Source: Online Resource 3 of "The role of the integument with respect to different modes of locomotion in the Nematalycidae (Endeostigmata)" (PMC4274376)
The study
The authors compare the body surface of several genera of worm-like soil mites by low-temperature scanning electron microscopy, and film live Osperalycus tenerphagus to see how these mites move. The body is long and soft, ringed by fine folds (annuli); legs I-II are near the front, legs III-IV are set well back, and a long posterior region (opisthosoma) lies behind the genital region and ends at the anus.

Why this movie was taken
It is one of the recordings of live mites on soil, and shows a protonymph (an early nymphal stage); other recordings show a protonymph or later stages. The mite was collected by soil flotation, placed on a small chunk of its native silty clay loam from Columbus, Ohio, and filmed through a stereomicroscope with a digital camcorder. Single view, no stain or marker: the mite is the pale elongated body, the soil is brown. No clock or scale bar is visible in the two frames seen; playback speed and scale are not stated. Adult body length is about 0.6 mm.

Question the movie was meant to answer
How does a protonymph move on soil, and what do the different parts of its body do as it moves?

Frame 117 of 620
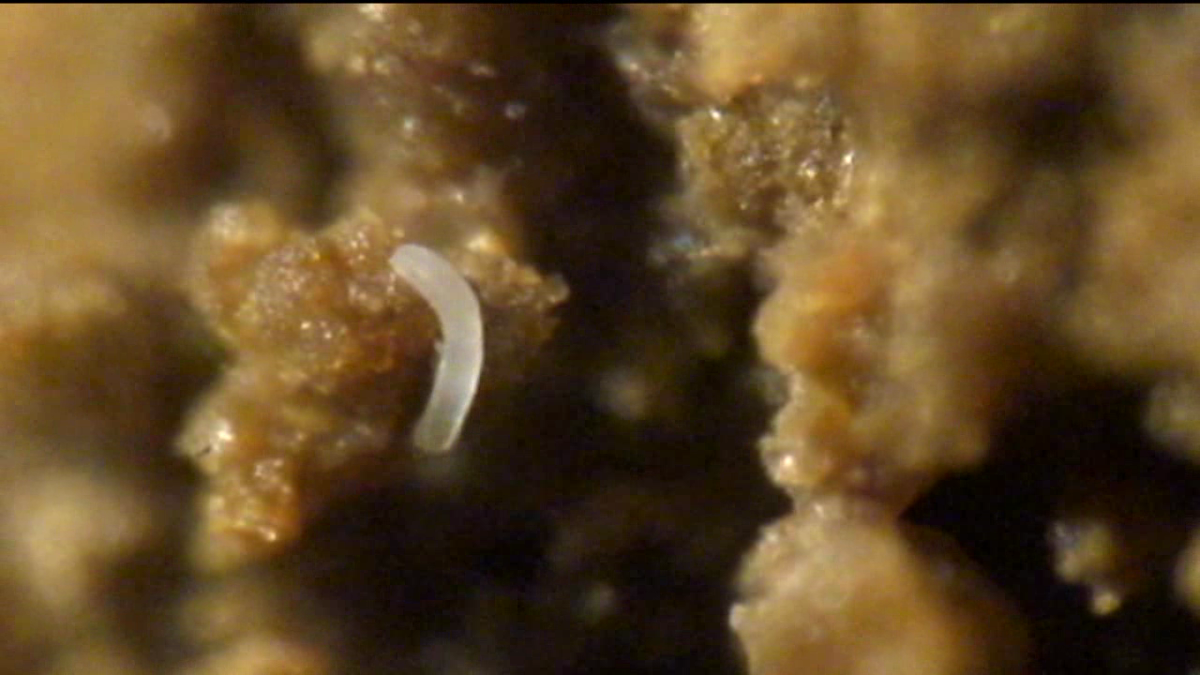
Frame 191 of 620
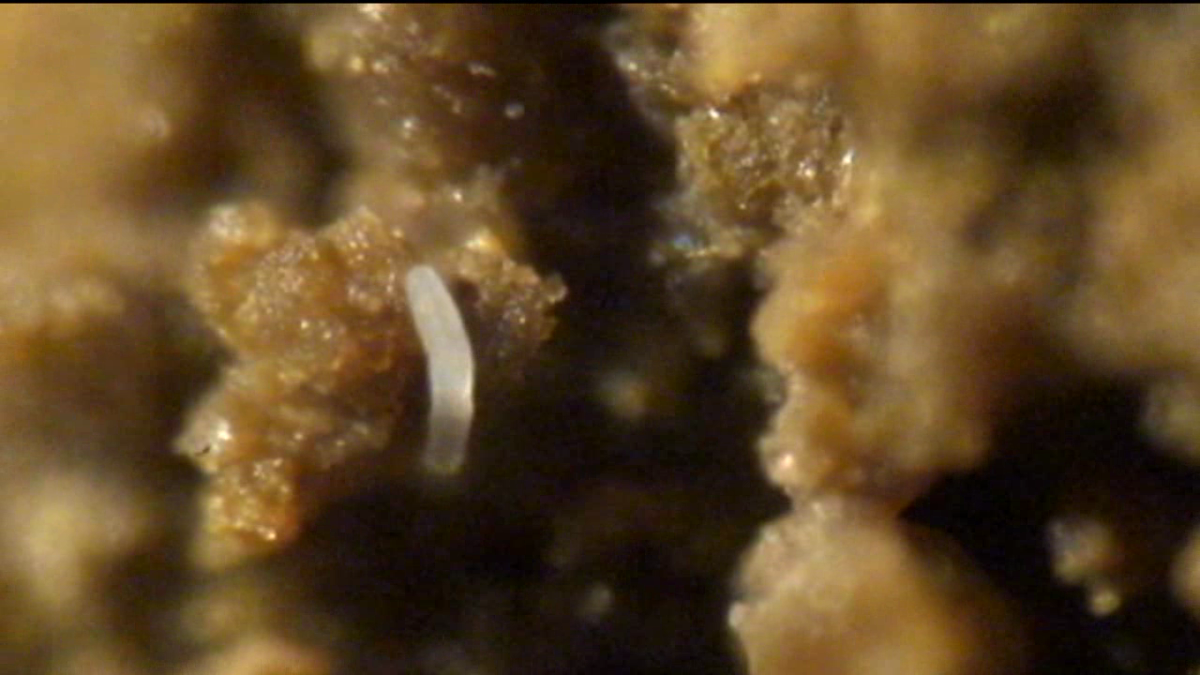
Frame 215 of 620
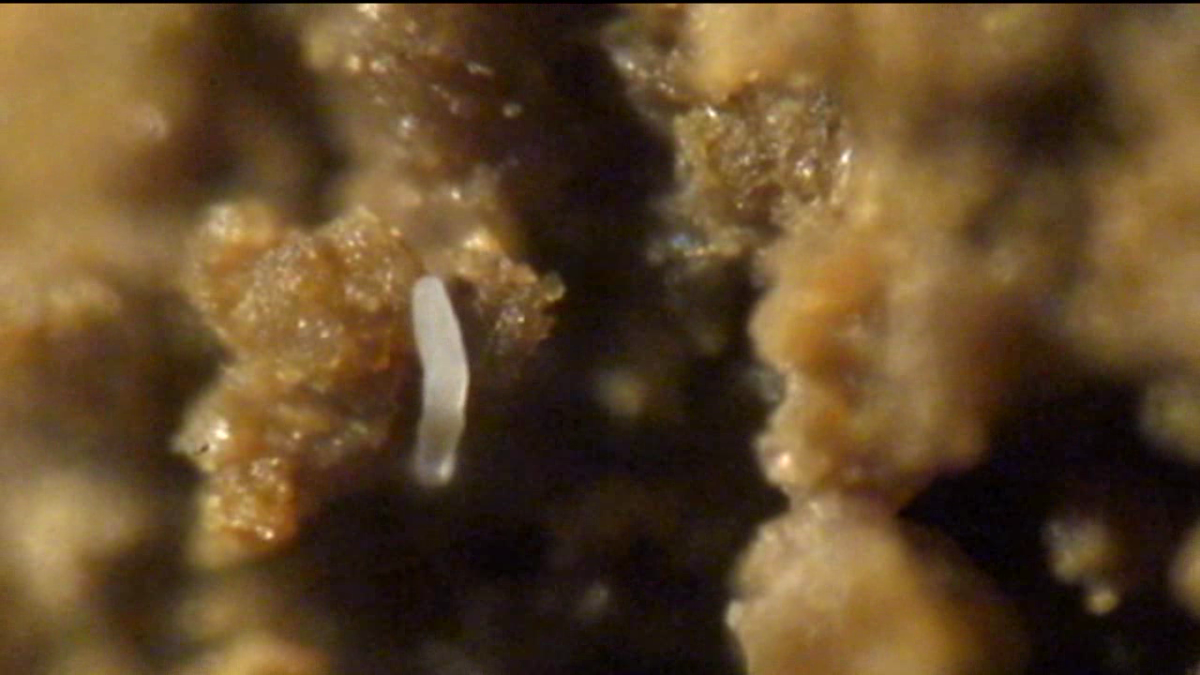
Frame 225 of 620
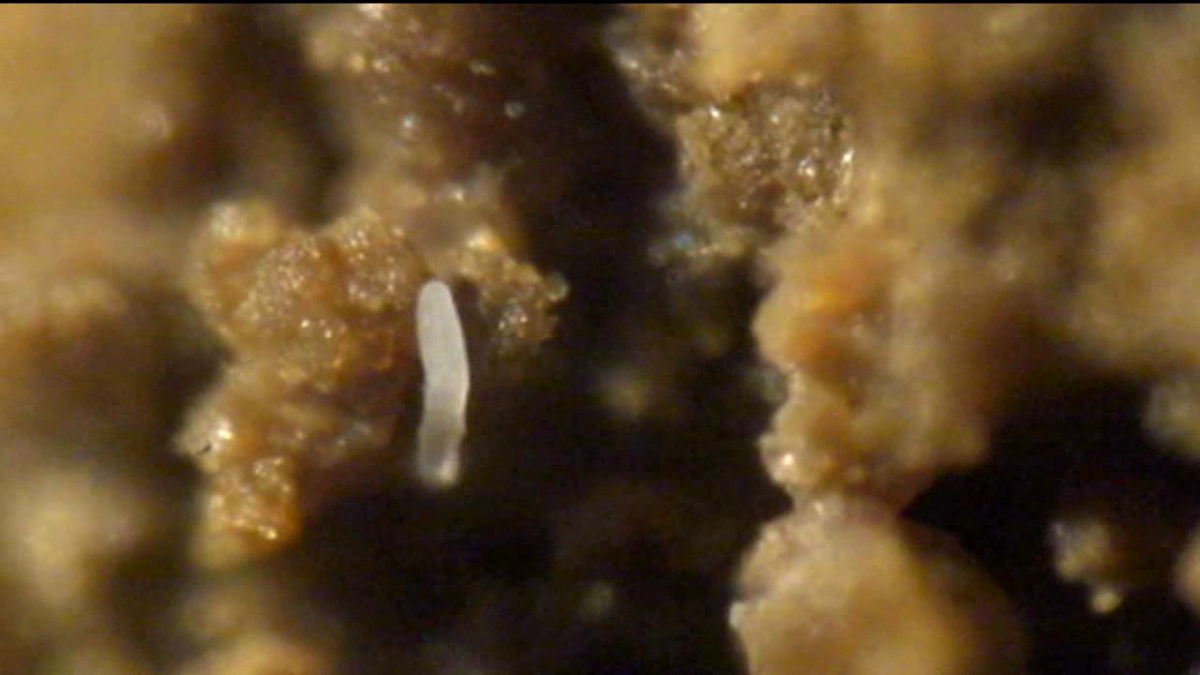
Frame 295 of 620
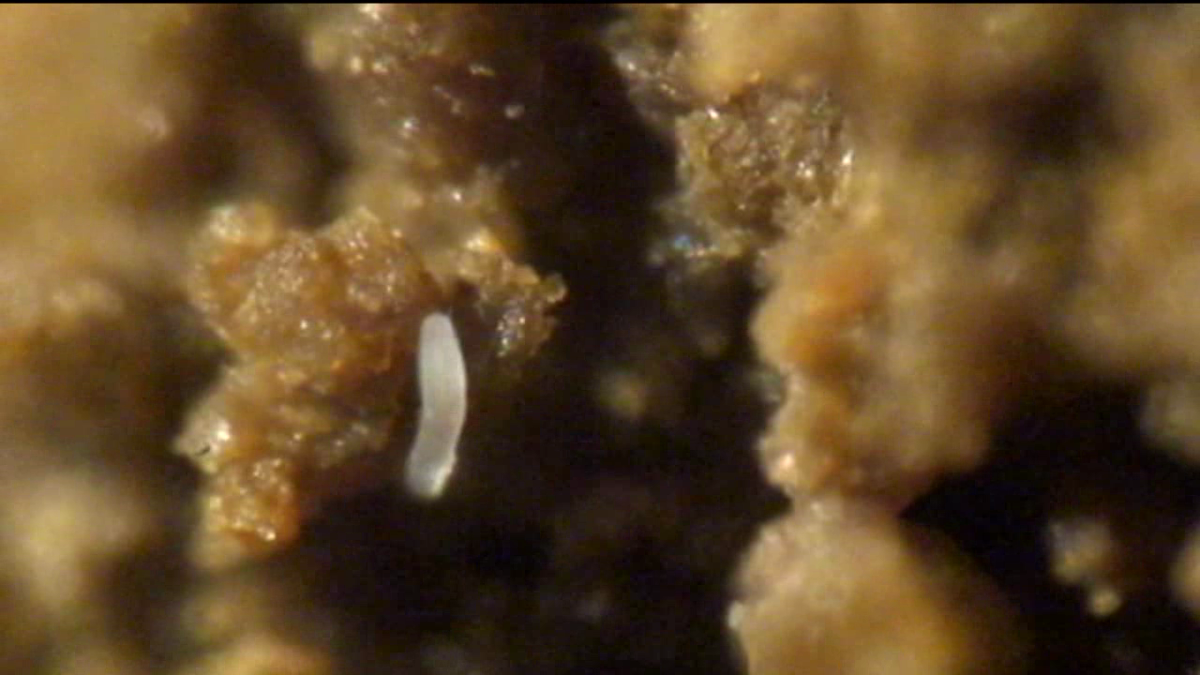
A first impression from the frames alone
The mid-body leg repeats its stroke at about the same interval whether the trunk is advancing or stalled. Seen: the mid-body leg stands out twice about 25 frames apart while the trunk is moving forward (117-191). It then extends six times at about 25-frame intervals (445-587) while the rear tip stays almost in place. The front appendage folds back twice about 30 frames apart early on. Inference: the leg rhythm may come from a central oscillator that is not locked to trunk shortening or body progress, so leg stepping and trunk shortening would be two separable motor programmes. The study frames the trunk as the main mover, and an uncoupled leg rhythm would change that view. Caveats: the early phases rest on only two events each, playback speed is unknown, and leg I/II and leg III/IV identities are probable only.

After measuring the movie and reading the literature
Mite leg keeps stepping when its body stalls
In one film of one young worm-like soil mite, a mid-body leg swung forward five times while the body crept ahead and six times while it was nearly stuck, at uneven gaps averaging 26 to 30 video frames, but the leg stopped during pauses and no separate leg clock was shown.

No test available here can show a separate leg clock. That needs a known frame rate, a second view, visible foot contact and many more cycles. The evidence is one leg level in one mite: five strokes during early advance, one or two between, and six during the late stall, with no repeat of the rhythm in three other movies.

The protonymph's front points down into a dark crack while its rear trails over a crumb. A small projection on its crumb-side flank comes and goes. Its distance from the rear tip stays near 113-132 px from frame 151 to 581, which fits legs III/IV. Late strokes begin near 445, 473, 499, 513, 549 and 575, and in six of six the bright point first moves forward, as in a swing. Early strokes begin near 115, 145, 173, 195 (faint) and 237. Legs III and IV may have been counted together.

The stall is real in projection: the rear tip moves 0.041 px per frame late, against 0.21 to 0.89 earlier. The contrast is imperfect, since one of the two early cycles measured gained only 3.3 px, within the late range.

The regularity is weaker than claimed. Early gaps average 30.5 frames and late gaps 26.0, with coefficients of variation of 0.27 and 0.30. With a modest dead time, chance gives gaps as even in 11 to 30% of trials. The means differ by 4.5 plus or minus 12.9 frames, so a large difference is not excluded. The late autocorrelation peak is 0.33.

In both long pauses, 263-327 and 357-441, the leg does not project. An event near 350 comes with a renewed creep. Stepping comes in bouts. On the other side, the longest early gap fell in the fastest rear movement, so cadence did not follow rear speed there. Locking of leg to trunk was not found for rear tip or front edge, and width and brightness gave marginal, uncorrected hits; six cycles settle nothing.

In Online Resource 2 the legs step unevenly and then stay out. In Online Resource 4 the leg region follows one slow body cycle. Online Resource 1 does not resolve the legs.

The source paper already says the mite crawls with its legs, that protonymphs drag the rear, and that legs III/IV can crawl or anchor while body regions act independently. Cyclic leg movement without ground contact is known in insects. What is left as new is a rough interval. The likeliest reading is ordinary stepping with little grip, or descent out of view; the cause of the stall is untested.

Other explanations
1. Central leg oscillator not locked to the trunk (first reader; about 10%). For: 6 late events with rear gain of only -1 to +4 px per cycle; longest early gap during fastest rear movement. Against: 4 and 5 gaps, CV about 0.3, no stepping in 2 of 2 pauses, uneven in ESM2. Sensory-driven stepping would look the same; nothing here separates them.
2. Leg and trunk locked, with the trunk cycling in place (about 15%, may coexist with the best explanation). For: front brightness |r|=0.47 at lag -24 frames (surrogate p=0.02), width 0.46 at +32 (p=0.047). Against: uncorrected over four traces, lags about one whole cycle, rear tip p=0.94, front edge p=0.23. About six cycles cannot show locking or its absence.
3. Searching or slipping without foothold (one form of the best explanation). For: legs swing into open dark space. Against: foot contact is not visible.
4. Legs III and IV counted together (about 25%, overlapping with the others). For: two bumps in 513-531; in ESM2 two neighbouring legs move separately. Each leg's interval would then be longer and the 'same interval' would fall. Not excluded.
5. Compression or noise (<3%): see observation details.

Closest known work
Nearest: PMC4274376 (source, opened): same animal and movie; leg crawling, rear dragging and independent body regions are stated. What is left as new is only a rough stroke count and interval, and that strokes continue at little projected progress. PMC8427173 (opened at passages): review of panarthropod walking; swing duration nearly constant, stride frequency rises with speed by shorter stance. Same: repeated swings; differs: cadence here did not clearly change with progress, but the comparison is too small to contradict it. PMC11410187 (opened at passages): tardigrades; step period falls with speed, swing roughly constant; 103 animals with contact timing. PMC5704076 (opened at passages): stick-insect model; loss of ground contact turns stepping into cyclic searching, so legs cycling without propulsion is known; insect front leg, restrained. No paper on leg timing in Nematalycidae was found in 7 searches.

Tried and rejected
First body mask lost the dim front end, so its length and front traces were dropped. The flank kymograph showed late events clearly but jumped at the rear end; rear tip was remeasured by half-maximum. The 'reach' trace was unstable and discarded. The automated signal is clear late but weak for events at 173, 195 and 237 (bright trunk, soil behind), so those onsets are by eye. I suspected one rear-tip advance per stroke; cross-correlation did not support it (p=0.94). The first ESM4 analysis ran out of memory and was redone.

